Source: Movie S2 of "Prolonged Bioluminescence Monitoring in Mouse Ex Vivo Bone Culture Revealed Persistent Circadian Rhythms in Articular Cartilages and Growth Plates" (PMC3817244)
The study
The authors culture bones from PER2::Luciferase knock-in mice, in which firefly luciferase is fused to the clock protein PER2, and record the emitted light to ask whether bone has a clock of its own and how chemicals affect it.

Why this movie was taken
It is the low-magnification view, meant to show a whole femur, both proximal and distal ends, in one field. The femur came from a 2.4-week-old (juvenile) mouse and was cultured for 4 days before imaging. For synchronization, bones were treated with forskolin (10 µM, 1 h), then given fresh medium. Single greyscale panel from a sensitive CCD camera; brightness is bioluminescence from PER2::Luc with luciferin in the medium, not fluorescence. One image per hour, 88 frames; the printed clock reads hours:minutes:seconds, from about 1 h to 88 h. The vertical bar at right is unlabelled, probably a grey-level scale. No length scale is given.

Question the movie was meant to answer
Where in the femur does PER2::Luc light come from, and how, if at all, does it change over several days in different parts of the bone?

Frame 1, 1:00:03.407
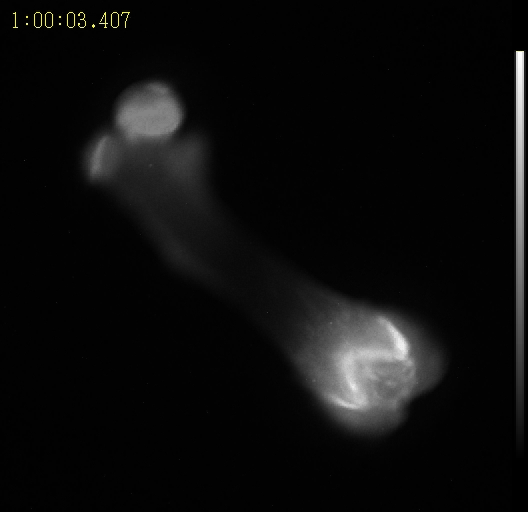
This is a juvenile mouse femur still built for lengthening. At its growth plates, chondrocytes divide, stack into columns, enlarge and are replaced by bone, while the shaft is mostly mineralised bone around marrow. Many mammalian cells carry a clock in which CLOCK and BMAL1 switch on *Per* and *Cry* genes, whose proteins accumulate, repress that drive and are degraded, in roughly 24 h. In the knock-in, luciferase reports PER2 protein abundance. In other cells, forskolin raises cAMP and, through CREB, induces *Per* genes, pulling scattered clocks into a common phase. The test is whether isolated femur then cycles, and whether its regions do so together.

At about 1 h, PER2::Luc is already present and strongly regional. The distal end emits most along a sharp zigzag band matching the folded growth plate, with weaker, mottled light from the region cupped by it. The femoral head, still cartilage or only starting to mineralise at this age (PMC8830887), is brightest in its half toward the neck and dimmer outward, apart from a small cap. A thin line crosses the greater trochanter, possibly its growth plate. The shaft is faint apart from two bulges, probably the lesser and third trochanters, through fewer or less active cells, or light lost in mineralised bone. The tissue is alive enough after four days in culture to supply ATP and oxygen to luciferase, but one frame cannot show rhythm or phase.

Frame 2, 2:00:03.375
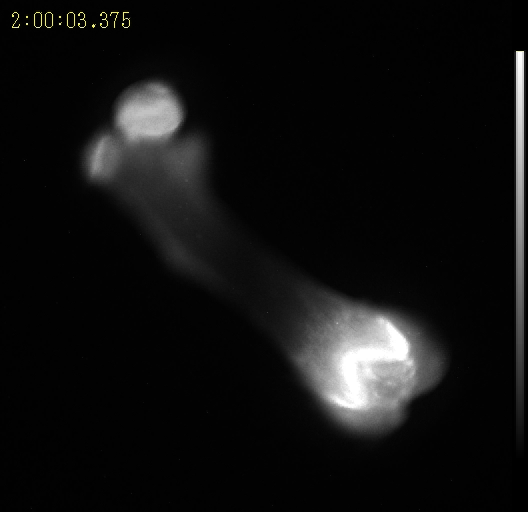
The whole femur is accumulating PER2::Luc or supplying its luciferase better, and within an hour both ends rise together. The distal growth plate brightens so much that its folded band now saturates the display, so its true gain is hidden. Where the signal stays readable, the rise is nearly proportional: the metaphysis on the shaft side of the plate, where cartilage gives way to new bone, and the femoral head gain about half, the ossifying region cupped by the plate, the condyles, the trochanter's line and the shaft about 35–40%. Regional contrast therefore comes mostly from how much reporter each tissue already held, not from which tissue responds.

The probable driver is forskolin: cAMP–CREB induction of *Per2* would be followed by translation, giving a protein rise on this timescale. Fresh luciferin soaking into the tissue, or recovery from the medium change, could add to it or mimic it, and a rise this similar everywhere does not separate them. A shared rise fits a common resetting stimulus, but only a later fall and a second rise would show a running clock.

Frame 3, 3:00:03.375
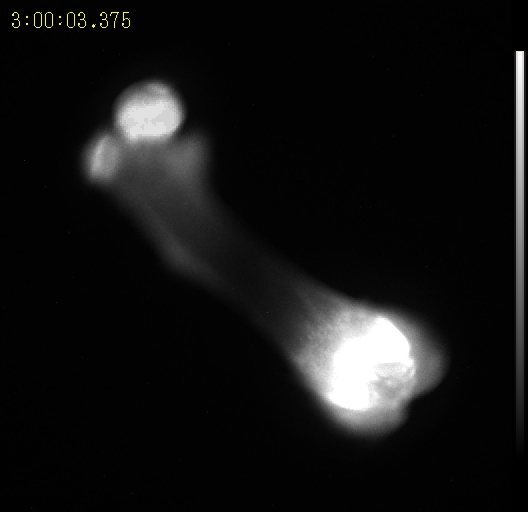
PER2::Luc is still climbing at both ends, and the rise is steepest just on the shaft side of the distal growth plate. The saturated zone now fills the folds on that side, while the plate's epiphyseal border stays sharp and in place. Cells cannot have migrated or grown that far in an hour, so hypertrophic chondrocytes and cells of the youngest metaphyseal bone are probably accumulating reporter where they sit. Light scattered from the plate may enlarge the zone, but simple camera blooming should spread both ways.

The readable metaphysis gains about 40% within the hour, against about 20–25% in the femoral head, the epiphyseal tissue cupped by the plate and the trochanter's line, and somewhat more in the tissue beside that line. The shaft rises too, from a low level. The head keeps its gradient, brightest toward the neck, as every part of it brightens. Every region is therefore still gaining, but the cartilage that started brightest is now slowing relative to young bone.

Continued forskolin-induced PER2 synthesis fits, though luciferin entry could still contribute. Saturation now hides the distal plate's own time course.

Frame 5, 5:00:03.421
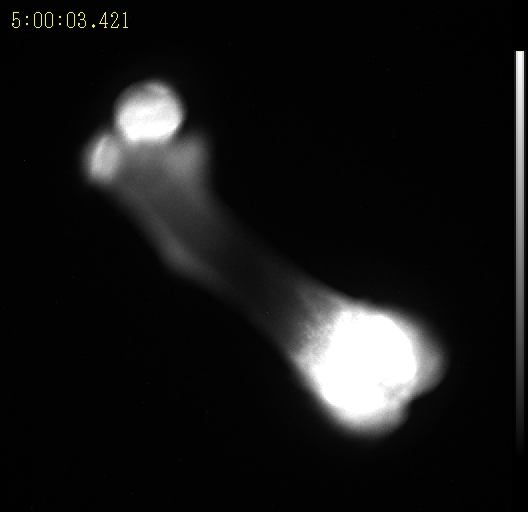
The femur is still accumulating PER2::Luc four to five hours into the record, but its parts no longer rise alike. The metaphysis and the condylar cartilage both gain about a third over these two hours, and the shaft's flank does so too from a low level. The epiphyseal tissue cupped by the distal growth plate brightens until saturation hides most of it, leaving one dimmer pocket near the notch between the condyles. Because saturation now spreads on both sides of the plate, scattered light probably contributes more than I allowed before, and the plate's own course is unreadable.

The proximal end is the better guide. The femoral head's centre has levelled off by 5 h while its margin toward the neck keeps brightening and overtakes it, so chondrocytes of one head are already following different courses. The trochanter's line gains more slowly than the tissue beside it.

Such a bone-wide rise fits PER2 synthesis outpacing degradation after forskolin, with the two now nearly balanced in the head's centre. Slow luciferin entry could still lift deep tissue, but it does not explain why one part of the head stalls as its neighbour climbs. No region has clearly turned down.

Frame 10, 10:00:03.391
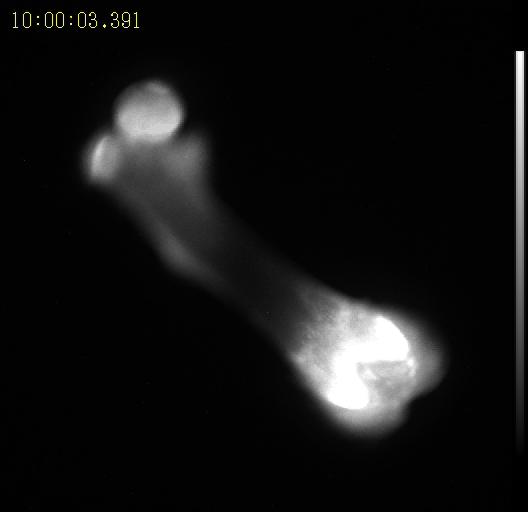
The femur passes its first PER2::Luc maximum and begins to lose reporter, in a regional order. The femoral head's centre turns first, at about 5 h. Its neck-side margin, the metaphysis and the condyles turn at about 6 h, the trochanter's line at about 7 h, and the shaft's flank, probably at the third trochanter, at about 8 h. The distal growth plate leaves saturation mainly after 8 h, so its own turning point is hidden, although its readable neighbours place the distal end's maximum near 6 h. By 10 h the metaphysis and the epiphyseal tissue cupped by the plate have fallen clearly, leaving the fold still saturated between them, and the flank has only just begun to decline. In the head, the side toward the neck stays brightest.

PER2 degradation now probably exceeds synthesis as the forskolin-driven cAMP–CREB signal wanes. In other cells, CK1 marks PER2 for proteasomal destruction while PER–CRY represses new transcription. Continuing luciferin entry alone cannot explain a fall, and uniform substrate exhaustion fits poorly with turning points hours apart. A single induced pulse could still look like this; a second rise would be needed to show a clock.

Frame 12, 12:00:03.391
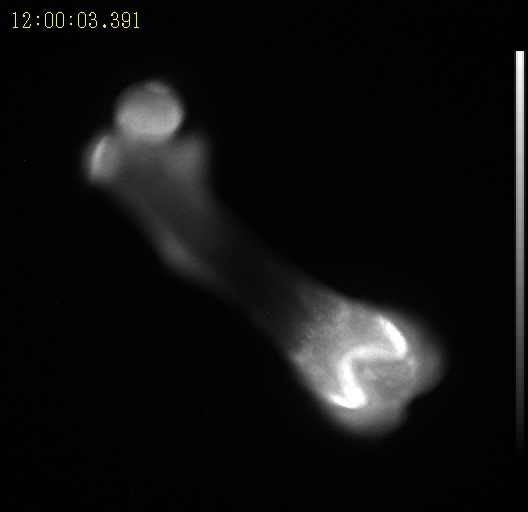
The femur keeps losing PER2::Luc, and the distal growth plate itself has now joined the visible fall. Between 10 and 12 h its saturated zone shrinks to the thin folded band seen at the start, retreating mostly from the shaft side while the epiphyseal border stays put. The middle of the fold is readable by 12 h, but parts of the outer limbs still saturate. The highest reporter level therefore lies in the plate's chondrocytes, and the broad earlier zone probably combined neighbouring metaphyseal cells with scattered light.

The metaphysis, the epiphyseal tissue and the femoral head dim over the same hours, and the trochanter's line dims less than its surroundings, as expected of cells that peaked about an hour later. The distal plate need not have peaked late; starting from a higher level could explain its persistence.

Such a shared decline fits PER2 clearance with *Per2* transcription repressed, since the luciferase fusion should be degraded along with PER2. A fading forskolin response would look the same so far.

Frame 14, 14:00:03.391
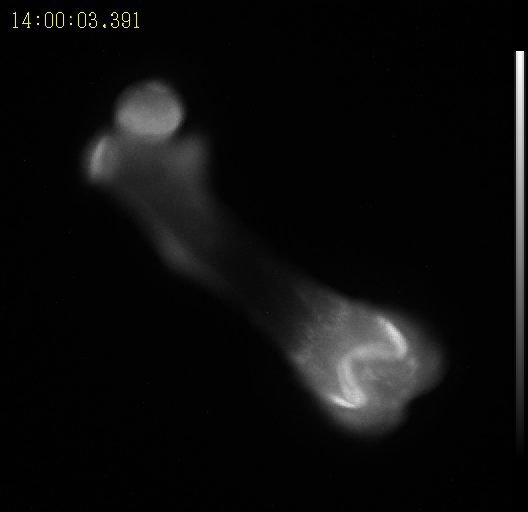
The distal growth plate is losing PER2::Luc in step with its neighbours, and its decline can now be followed. The outer limbs, still saturated in places at 13 h, are almost entirely readable by 14 h. The middle of the fold and the metaphysis each lose about a third in two hours, and the cupped epiphyseal tissue nearly as much. This supports the reading that the plate's middle stayed bright because it started higher, although its hidden peak could still differ by an hour or two.

Other cells lose less. The outer limbs fall by about a quarter, the trochanter's line by a little under a fifth against a quarter in the tissue beside it, and the femoral head's centre by about a fifth, so clearance, remaining synthesis or timing probably differs between regions. The outer limbs may also look bright because the plate is seen more edge-on there, stacking more chondrocytes along the line of sight, but viewing angle alone would not slow their loss.

A loss this fast implies active turnover of the PER2 fusion with little replacement. The fold's unchanged shape and position argue against tissue breakdown, but not against a fading forskolin pulse.

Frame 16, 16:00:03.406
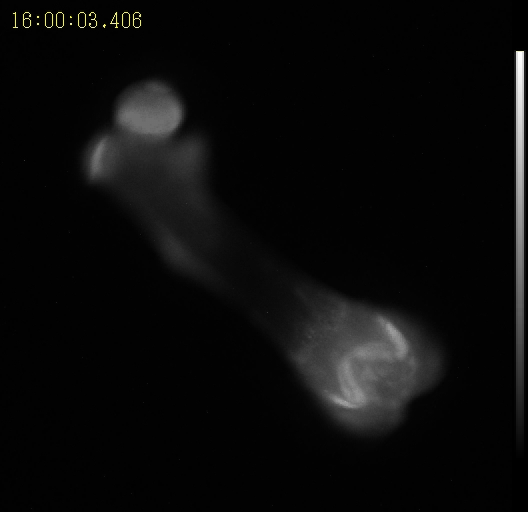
The femur is still clearing PER2::Luc faster than its cells replace it, with no region turning upward by 16 h. The distal growth plate dims through both hourly steps and its outer limbs are now fully readable, while the metaphysis, the cupped epiphyseal tissue and the trochanter's line fade with it. The femoral head loses less, so it now roughly matches the middle of the distal fold, which outshone it two hours ago.

That shift strengthens the case for regional differences in timing or turnover. Cells of the head may clear PER2 more slowly, keep more residual synthesis or approach their trough on a different schedule. Luciferin loss alone would not readily dim one end faster, although oxygen or substrate supply could differ between tissues.

The steady fall fits PER–CRY repression outlasting the forskolin burst, with existing PER2 being degraded. If a clock is running, repression should lift as PER–CRY falls and the loss should then slow and reverse; neither is visible yet.

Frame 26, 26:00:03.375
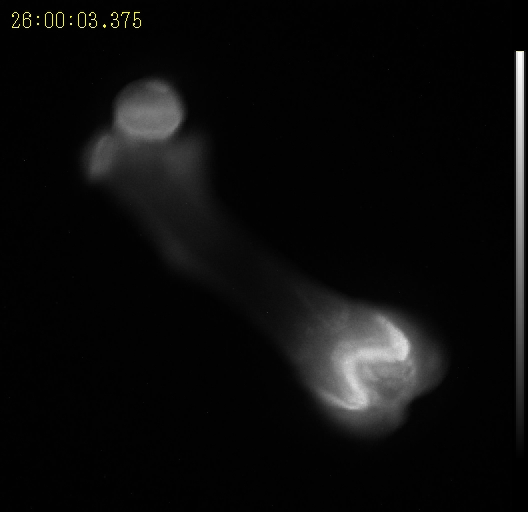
The distal growth plate has started a second PER2::Luc rise with no reported new stimulus, the first direct sign that a clock is running here rather than one fading forskolin pulse. Its fold dims until about 18–19 h, is recovering by 21 h and has nearly doubled by 26 h, with no peak yet. PER–CRY repression has probably lifted as those proteins were cleared, letting CLOCK–BMAL1 drive *Per2* again.

Recovery reaches the rest of the bone in sequence. The metaphysis beside the plate doubles as well, from a trough at 19–20 h. The femoral head's centre rises only by about a quarter from 19 h, while its margin toward the neck and its small cap rise by about half. The trochanter's line keeps falling to about 23 h and dissolves as the tissue beside it, which turned at 20 h, brightens. The shaft's flank reaches its low near 22 h and is only beginning to recover. Turning points hours apart suggest that cells in different places hold different phases, and argue against restored luciferin or oxygen throughout the bone.

Within the plate, the middle rises before and faster than the outer limbs, which edge-on viewing alone cannot explain.

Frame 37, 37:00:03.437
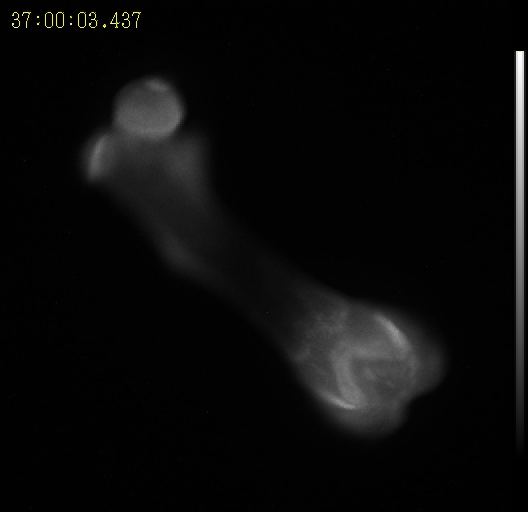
The distal growth plate has completed a second PER2::Luc cycle: its middle peaks around 28–29 h, its outer limbs around 30–31 h, and all of it falls through 37 h, roughly a day after the first maximum. A second rise and fall without new forskolin fits a self-running loop, with PER–CRY again repressing *Per2* while existing PER2 is degraded. The lower peak probably reflects cells drifting apart, weaker rhythms, or a first peak inflated by forskolin.

The middle and inner bends fade most, leaving the outer limbs as narrow bright strips, as at 14–16 h. Other tissues peak later still. The metaphysis and the femoral head's neck-side margin and cap crest at 30–31 h, while the trochanter's line and the shaft's flank crest only at about 33 h. The flank, faint as it is, has by then risen about 80% from its own trough, so the shaft carries a rhythm nearly as deep as the plate's, running four to five hours behind. The trochanter's line therefore re-emerges sharply while adjacent tissue dims. Cells rising in one place as others fall probably hold different phases, and a bone-wide loss of luciferin cannot explain it.

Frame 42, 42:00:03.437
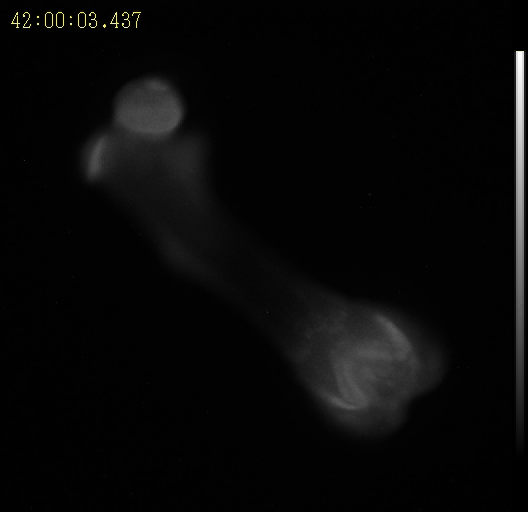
The femur is approaching its second PER2::Luc trough, about a day after the distal growth plate's first low at 18–19 h. Within the plate, the outer limbs now lose the most, fading from sharp strips to little more than the inner fold. The middle of the fold has nearly levelled off by 41–42 h, and the epiphyseal tissue it cups loses about a quarter, so the two now contrast only weakly. Limbs that stay bright and then fall late strengthen the idea that chondrocyte populations run hours apart, with PER–CRY repression and PER2 clearance reaching the limbs later.

The trochanter's line, the mottled metaphysis and the femoral head's cap and neck-side margin also dim, but the head's centre loses less than a fifth and now rivals the distal plate. The shaft's flank, which crested late, falls by about 40%, among the steepest losses in the bone. Gradual luciferin loss or declining tissue health could deepen this shared fall; a third rise would argue against either as the main cause.

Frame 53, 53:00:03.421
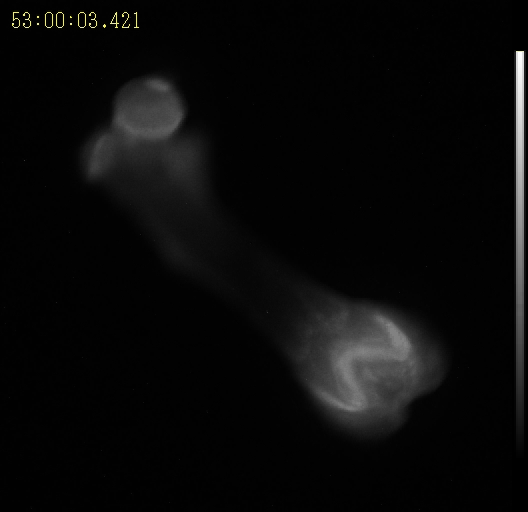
The distal growth plate has begun a third PER2::Luc rise, so lost luciferin or failing tissue cannot be the main cause of the preceding fall. Its trough lies around 42–44 h, roughly a day after the first. The fold recovers by 46–47 h and has gained more than half by 53 h, with its middle now levelling. PER–CRY repression has probably lifted again, letting CLOCK–BMAL1 restart *Per2*; no new forskolin was reported.

The narrow strips in the outer limbs merge into broader bands as the middle of the fold also rises. The later phase I assigned to whole limbs may therefore belong to a thin layer of chondrocytes within the plate, or to cells beside it.

The femoral head splits again: its centre makes a small crest at about 50 h and starts down, while its neck-side margin and cap, which troughed at 44–45 h, keep climbing to 53 h. The trochanter's line falls until about 48 h, softening as neighbouring tissue gains. The shaft's flank troughs at 47–48 h, about five hours after the fold, and is already recovering. These recurring offsets support local clocks holding different phases.

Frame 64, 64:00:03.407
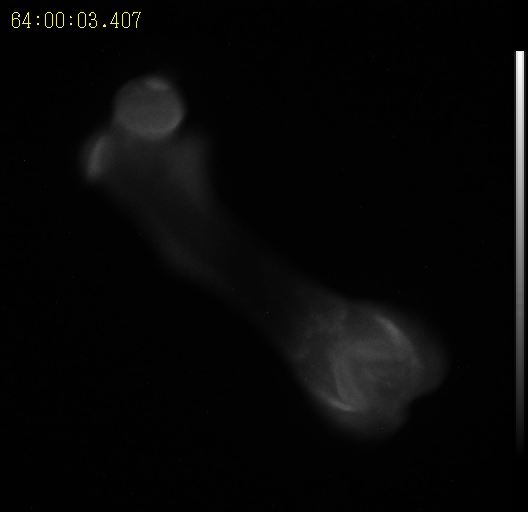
The distal growth plate has completed a third PER2::Luc cycle, its middle peaking around 52–53 h and its limbs around 54–55 h, and it falls through 64 h, roughly a day after its second peak. Three turns from one reported forskolin treatment make a self-sustaining local clock the best explanation, with PER–CRY again repressing *Per2* while existing PER2 is degraded.

The plate's bends and middle lose about half, nearing the epiphyseal tissue they cup by 64 h. The outer limbs lose less and thin to narrow strips as before. Later tissues follow: the head's neck-side margin and cap crest near 55 h, the metaphysis near 56 h, and the trochanter's line and the shaft's flank only near 58 h. The flank brightens by a fifth while the plate is already falling steeply, so it is cycling late rather than merely fading less. Because this order recurs, differently timed cells are likelier than tissue loss. The head's centre, already declining at 53 h, falls about as far as its margin, but its own swings are shallow; a weak clock or mixed light from overlapping cells could explain that.

The head is also about a tenth wider than at the start, so its cartilage is probably growing or swelling in culture.

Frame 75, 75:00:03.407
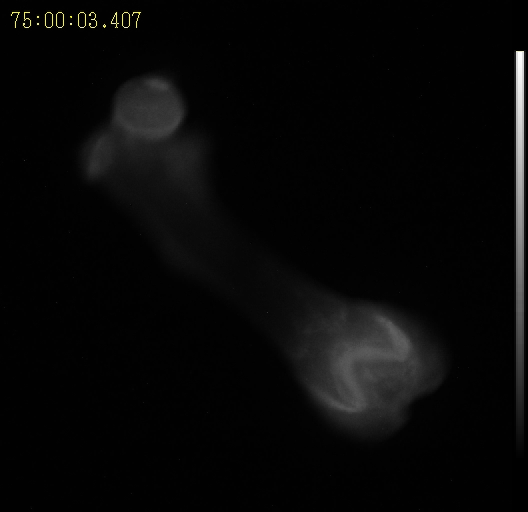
The distal growth plate has begun a fourth PER2::Luc rise, so its clock is still running almost three days after forskolin. Its middle reaches a shallow trough around 65–67 h, roughly a day after the last one. The fold is clearly recovering by 69 h and stands out as a continuous band by 75 h, about when its rise levels. PER–CRY repression has probably lifted again, restarting *Per2*.

The thin strips in the outer limbs keep fading to about 68–69 h while the middle starts to brighten, before broader bands replace them. Neighbouring cells moving in opposite directions at once favour a true phase lag of one to three hours over slower clearance alone, and argue against a shared change in luciferin or oxygen.

The metaphysis and the femoral head's neck-side margin and cap trough near 69 h and then recover, whereas the head's centre troughs by about 65 h, crests weakly near 73 h and is slipping again by 75 h. The shaft's flank does not turn until 71–72 h, and the trochanter's line fades throughout, losing its sharpness. The margin's lag behind the fold has grown from about one hour at the first trough to about three, so regions probably run at slightly different periods.

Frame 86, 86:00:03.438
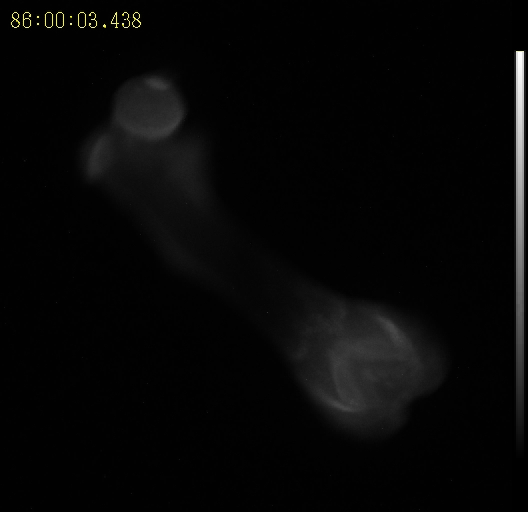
The distal growth plate has turned over its fourth PER2::Luc peak, at about 75–76 h in its middle and 77–78 h in its limbs, roughly a day after the third, and is losing reporter through 86 h. Its loop has therefore kept near-daily time across four peaks without another reported forskolin dose, with PER–CRY probably repressing *Per2* again while existing PER2 is cleared.

The order within the plate also repeats: the middle and inner bends fade most, while the outer limbs narrow to strips from about 79–81 h. The femoral head's centre falls throughout, whereas its cap and neck-side margin crest near 78–79 h. The shaft's flank crests only at about 82–83 h, when the plate is well into its fall. That lag has lengthened from about four hours at the second peak to six or seven now, so the shaft's clock probably runs slightly slow and is only weakly coupled to the plate's. The trochanter's line stays nearly level while its surroundings dim, which makes it look sharper; its own rhythm has almost flattened.

Peaks are now much lower than early on. Cells drifting out of step would flatten the rhythm, but the lower overall light also allows luciferin loss or declining tissue health.

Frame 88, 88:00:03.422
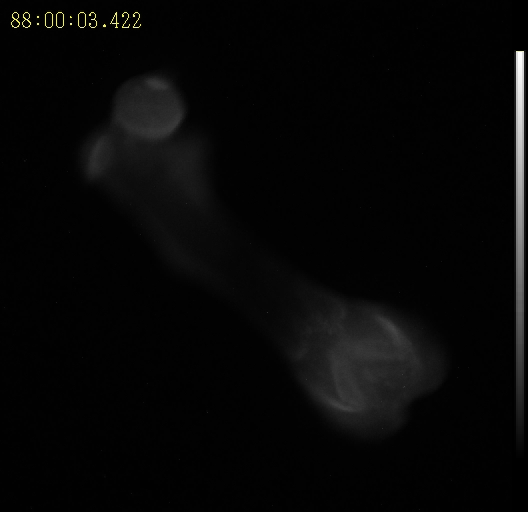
The distal growth plate is reaching its fourth PER2::Luc trough as the record ends, about when its near-daily spacing predicts. The middle of the fold loses only a few per cent over these two hours, so PER2 synthesis and clearance there are probably close to balance. The strips in the outer limbs fade slightly faster, on both sides of the plate. That agrees with their lag at earlier troughs, but the difference is too small here to be strong evidence.

The femoral head's centre has stopped falling, while its neck-side margin and the shaft's flank each lose about 6%, as expected of cells that crested later. The trochanter's line hardly changes. The shaft stays faint, so light this late still comes mainly from the cartilage-rich ends, although bone may hide some of the shaft's emission.

The recording stops before any fifth rise, so this turn is unconfirmed. The three earlier recoveries already support a self-sustaining clock, but whole-tissue light cannot separate damping within each cell from cells drifting apart.

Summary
In this juvenile femur, PER2::Luc reports PER2 abundance, mainly in the cartilage-rich ends. After forskolin, light rose throughout the bone from 1 to about 5–8 h, probably through cAMP–CREB induction of *Per2*, perhaps helped by luciferin entry. The femoral head's centre turned down first, after 5 h, and the shaft's flank last, after 8 h. Saturation hid the distal growth plate's first peak, but the metaphysis and condyles peaked at 6 h.

The plate's middle then reached troughs near 18–19, 42–43 and 65–67 h and peaks near 28–29, 52–53 and 75–76 h with no reported new stimulus; a fourth low was forming at 88 h. The likely engine, known from other cells, is CLOCK–BMAL1 driving *Per* and *Cry*, PER–CRY repressing that drive, and PER degradation releasing it; in other femurs with this reporter, growth-plate rhythms were lost without BMAL1 (PMC4772627). Peaks became much lower, through desynchrony, damping within cells, luciferin loss or declining health.

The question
PER2::Luc light comes mostly from the folded distal growth plate, with less from the metaphysis, epiphysis, femoral head and greater trochanter. The shaft is faint, although bone may hide some of its light.

The movie clearly shows near-daily cycles in the distal plate, with three recoveries between 18 and 77 h. Other regions cycle too, later and in a repeated order: the plate's outer limbs, the metaphysis and the head's neck-side margin by roughly one to three hours, and the shaft's flank, probably the third trochanter, by four to seven hours. The flank is faint but swings nearly as much in proportion as the plate. The trochanter's line is similarly late and flattens by the fourth cycle, and the head's centre swings least. Light from overlapping cells mixes, and saturation obscures the plate at about 2–13 h. Without an untreated bone, it cannot show that forskolin synchronized the cells.

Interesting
1. Regions drift apart. The flank's lag behind the plate grows from about four to six or seven hours over three peaks, and the neck-side margin's from about one to three hours over three troughs. Their clocks probably have slightly longer periods and little coupling. Thin strips in the plate's outer limbs also run one to three hours late; they may be one chondrocyte layer or adjoining perichondrium. The lags are fairly certain, the cell types are not. Separating the pieces and recording each, then staining live-imaged sections for collagen II and X, would test this.

2. The femoral head's cap and neck-side margin swing about twice as far as its centre, whose weak crests come early (about 28, 50 and 73 h). The head mineralises directly, without a secondary ossification centre (PMC8830887), so maturing central chondrocytes may have weaker or faster clocks, or be poorly supplied or desynchronized. Confidence is moderate. Single-cell imaging, histology and fresh luciferin would separate these.

3. The femoral head widens by about a tenth between 1 and 88 h, and its cap moves outward, while the distal plate and trochanter's line stay in place; the condyles' outer edges may advance a little too. A shift of the bone would not widen the head, so its cartilage is probably growing or swelling in culture. Confidence is moderate, because light, not tissue, defines the outline. Brightfield landmarks and EdU labelling, with and without a proliferation inhibitor, would test it.

